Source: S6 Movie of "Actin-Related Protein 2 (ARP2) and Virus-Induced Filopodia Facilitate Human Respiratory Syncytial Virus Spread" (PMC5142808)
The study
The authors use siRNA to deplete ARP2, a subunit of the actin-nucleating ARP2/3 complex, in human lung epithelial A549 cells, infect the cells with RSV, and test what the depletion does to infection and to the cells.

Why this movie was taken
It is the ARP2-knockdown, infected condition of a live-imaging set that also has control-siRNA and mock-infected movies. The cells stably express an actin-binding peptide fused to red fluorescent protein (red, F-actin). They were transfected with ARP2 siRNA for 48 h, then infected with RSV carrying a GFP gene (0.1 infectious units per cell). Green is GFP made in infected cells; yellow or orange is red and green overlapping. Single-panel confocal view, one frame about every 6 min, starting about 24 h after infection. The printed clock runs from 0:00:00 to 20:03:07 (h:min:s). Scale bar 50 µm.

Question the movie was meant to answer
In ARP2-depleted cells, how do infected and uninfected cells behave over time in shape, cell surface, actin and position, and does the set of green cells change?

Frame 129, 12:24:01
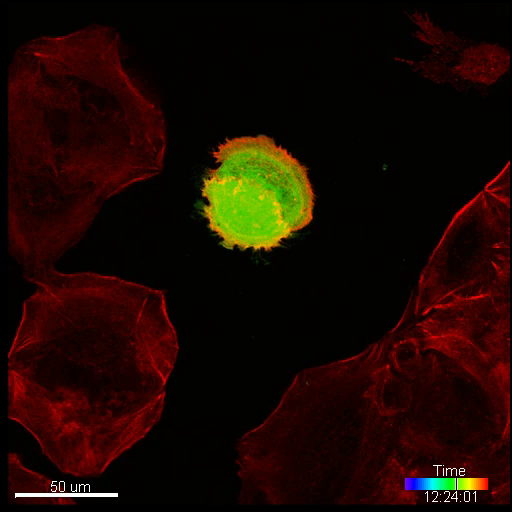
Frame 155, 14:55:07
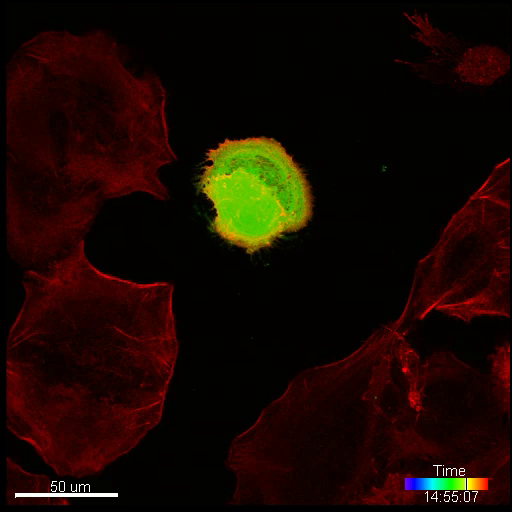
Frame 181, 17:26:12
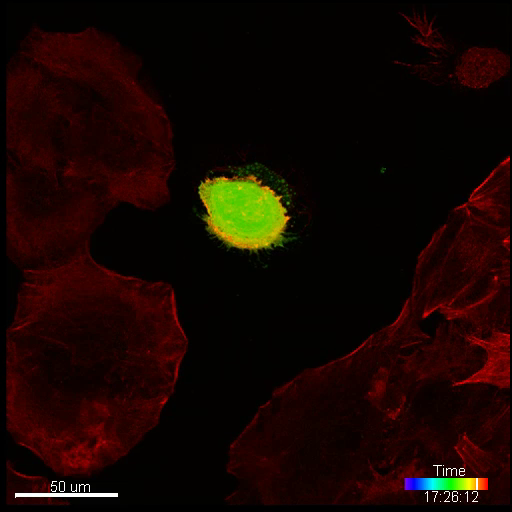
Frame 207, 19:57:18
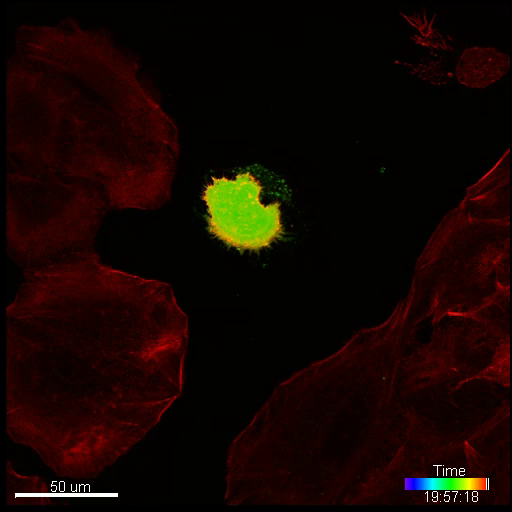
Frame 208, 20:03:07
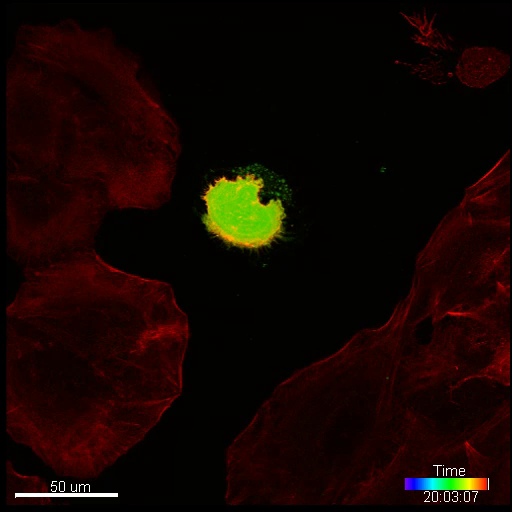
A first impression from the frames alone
An infected cell loses diffuse GFP within about 12 min while its actin web briefly keeps its shape, leaving GFP specks for over 3 h. Seen: after hours of stable shape the cell contracts and becomes lacy. Its diffuse GFP falls by about 60% between 16:39 and 16:51, the actin web fades in place by 17:26, and fixed GFP-positive specks remain to the end. Established: soluble GFP escapes when the plasma membrane opens, while a cytoskeleton can briefly outlast it. Inference: this was lytic death. Specks that keep GFP are probably sealed membrane fragments that could hold viral proteins or virions. Only the cell that began dimmer and then gained GFP dies; its brighter partner survives, so death does not simply follow the highest GFP. One event cannot link it to ARP2 loss.

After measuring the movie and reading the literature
An infected cell bursts, leaving fading actin scaffold
One virus-infected cell abruptly lost its green protein within about 17 minutes while its red actin scaffold stayed in place and faded over roughly 45 minutes, leaving fixed specks; four more infected cells in three other movies, with or without the knockdown, lost their green as abruptly, so this looks like ordinary lytic death.

No dye, pathway marker or viral stain exists in these movies and the mock movies were not opened, so membrane opening, mechanism and cause by RSV are inferred.

The event itself is real. After about an hour and a half of contraction, in which the dimmer cell becomes perforated and its actin signal rises, its green collapses. It was about 181 until frame 173 (16:39), then 144, 42 and 28. Above the final residue, 12% remains at 16:51 and 3% at 16:57. Neighbours and background do not change; the partner does not either, although its green is at the display ceiling. The red web stays in register and fades with a lag: half gone about 17 min after frame 173, about 95% by 17:26. A speckled residue stays to the end; 10 of 17 specks matched 2.5 h later against 14% by chance, or 9 of 18 from an earlier reference.

The simplest account is lytic death: soluble protein escapes and an adherent remnant stays. Leaving the focal plane should not leave the cell's own actin in position without its cytoplasm. That the specks are sealed fragments or carry viral material is unsupported; they also read in red. Fading red could be actin breakdown or the reporter washing out.

Five cells in four movies were followed through such a loss, and all five emptied in 2-3 frames: this one, two ARP2-depleted cells in S2, which has no actin reporter, and one control cell each in S1 and S5. In S5 a red remnant again outlasts green, although that mask favours a lag. ARP2 loss is therefore not required. These cells were chosen because they lost GFP. Three other collapsing control cells were not seen to lyse this way, one of them keeping GFP to the end, and none was seen in sampled S12 frames. I make no claim about frequency.

One contrast remains: bubbles before loss in 2 of 2 control cells and 0 of 3 depleted cells. With skipped frames, few fields and no blinding it is a weak lead.

The source text read, and Figs 7 and 8, treat filopodia, motility and spread, with only a general mention of cytopathic effect. Other figures could not be opened within the call limit. The nearest paper opened shows sudden rupture and release of cytosolic protein in pyroptotic macrophages; RSV-induced necroptosis is also published. What is left as new is the timing in two cells. I score it as an ordinary case of known lytic death.

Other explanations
1. Cell lifted or rounded out of the focal plane with GFP intact: about 5%. Single confocal view, no z-stack available. Against: the red web stays in register while green is lost and no green body reappears in 3 h; in S5 a dimming green bubble sits beside the red remnant.
2. Bleaching, gain, display or compression artefact: <1%; neighbours and background are flat.
3. Partner engulfed or fused with it and took the GFP: about 3%. Partner green did not rise, but it is at the plateau, so this test is weak. The red web stayed outside the partner.
4. Apoptosis then secondary necrosis as the route to lysis: about 30%. S1 and S5 cells bleb or round first; the S6 cell contracts without obvious bleb clusters. No marker tests it.
5. Phototoxicity, reporter or siRNA stress, not RSV, as the driver: about 20%. S2 has no actin reporter and still lyses. Mock movies not opened, so this is untested.
6. Specks as autofluorescent debris or organelles rather than trapped GFP: about 50%; they also show in red, and 18 h persistence in S2 fits either.

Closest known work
Nearest opened: PMC6294780 (by keyword), single-macrophage pyroptosis at 3-min frames: abrupt rupture, then release of LDH, beta-actin and HMGB1. Same: sudden loss of cytosolic content at single-cell scale. Differs: toxin trigger, macrophages, swelling before rupture (not visible in S6).
Also opened by keyword: PMC9194532, RSV-induced necroptosis in human airway epithelial cells per its abstract; no live GFP leak in the passages read. PMC12698537, review listing apoptosis, necroptosis and pyroptosis in RSV-infected epithelial cells.
Not opened, search abstracts only: PMC10611922, soluble proteins of any size leave pyroptotic cells while organelles stay in the corpse; PMC11695261, F-actin-rich filopodia crown pyroptotic corpses; PMC8262949, T. cruzi egress with host actin remodelling; PMC13595987, Arp2 knockout A549 with RSV-GFP, entry and uncoating.
Left as new: only the timing, in RSV-infected A549 cells, of an actin-reporter signal outlasting GFP (2 events). No paper read tests that exactly.

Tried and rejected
Global intensity or focus change: rejected. Duplicate or spliced frames: none. Automated scan for sudden green loss in S1, S2, S5, S12: fired mostly on moving cells, too unspecific to count deaths; it flagged both S2 events and others in S2 (frames 150-154 and 168-172) that I did not follow. One of these coincides with a visible shift of the S2 view; they are not counted. Deaths were checked by eye and fixed masks. ARP2-specific lysis: rejected, 2 siControl cells do it. Pre-lysis speck visibility: inconclusive. S5 red rising after frame 135 is a neighbour entering the mask. S2 speck matches fall from 16/16 at frame 54 to 9/16 at 140 and 5/16 at 150; dimming and drift are not separated, though specks are visible by eye to frame 236. 'Brighter partner survives': true only for the 3 h filmed.

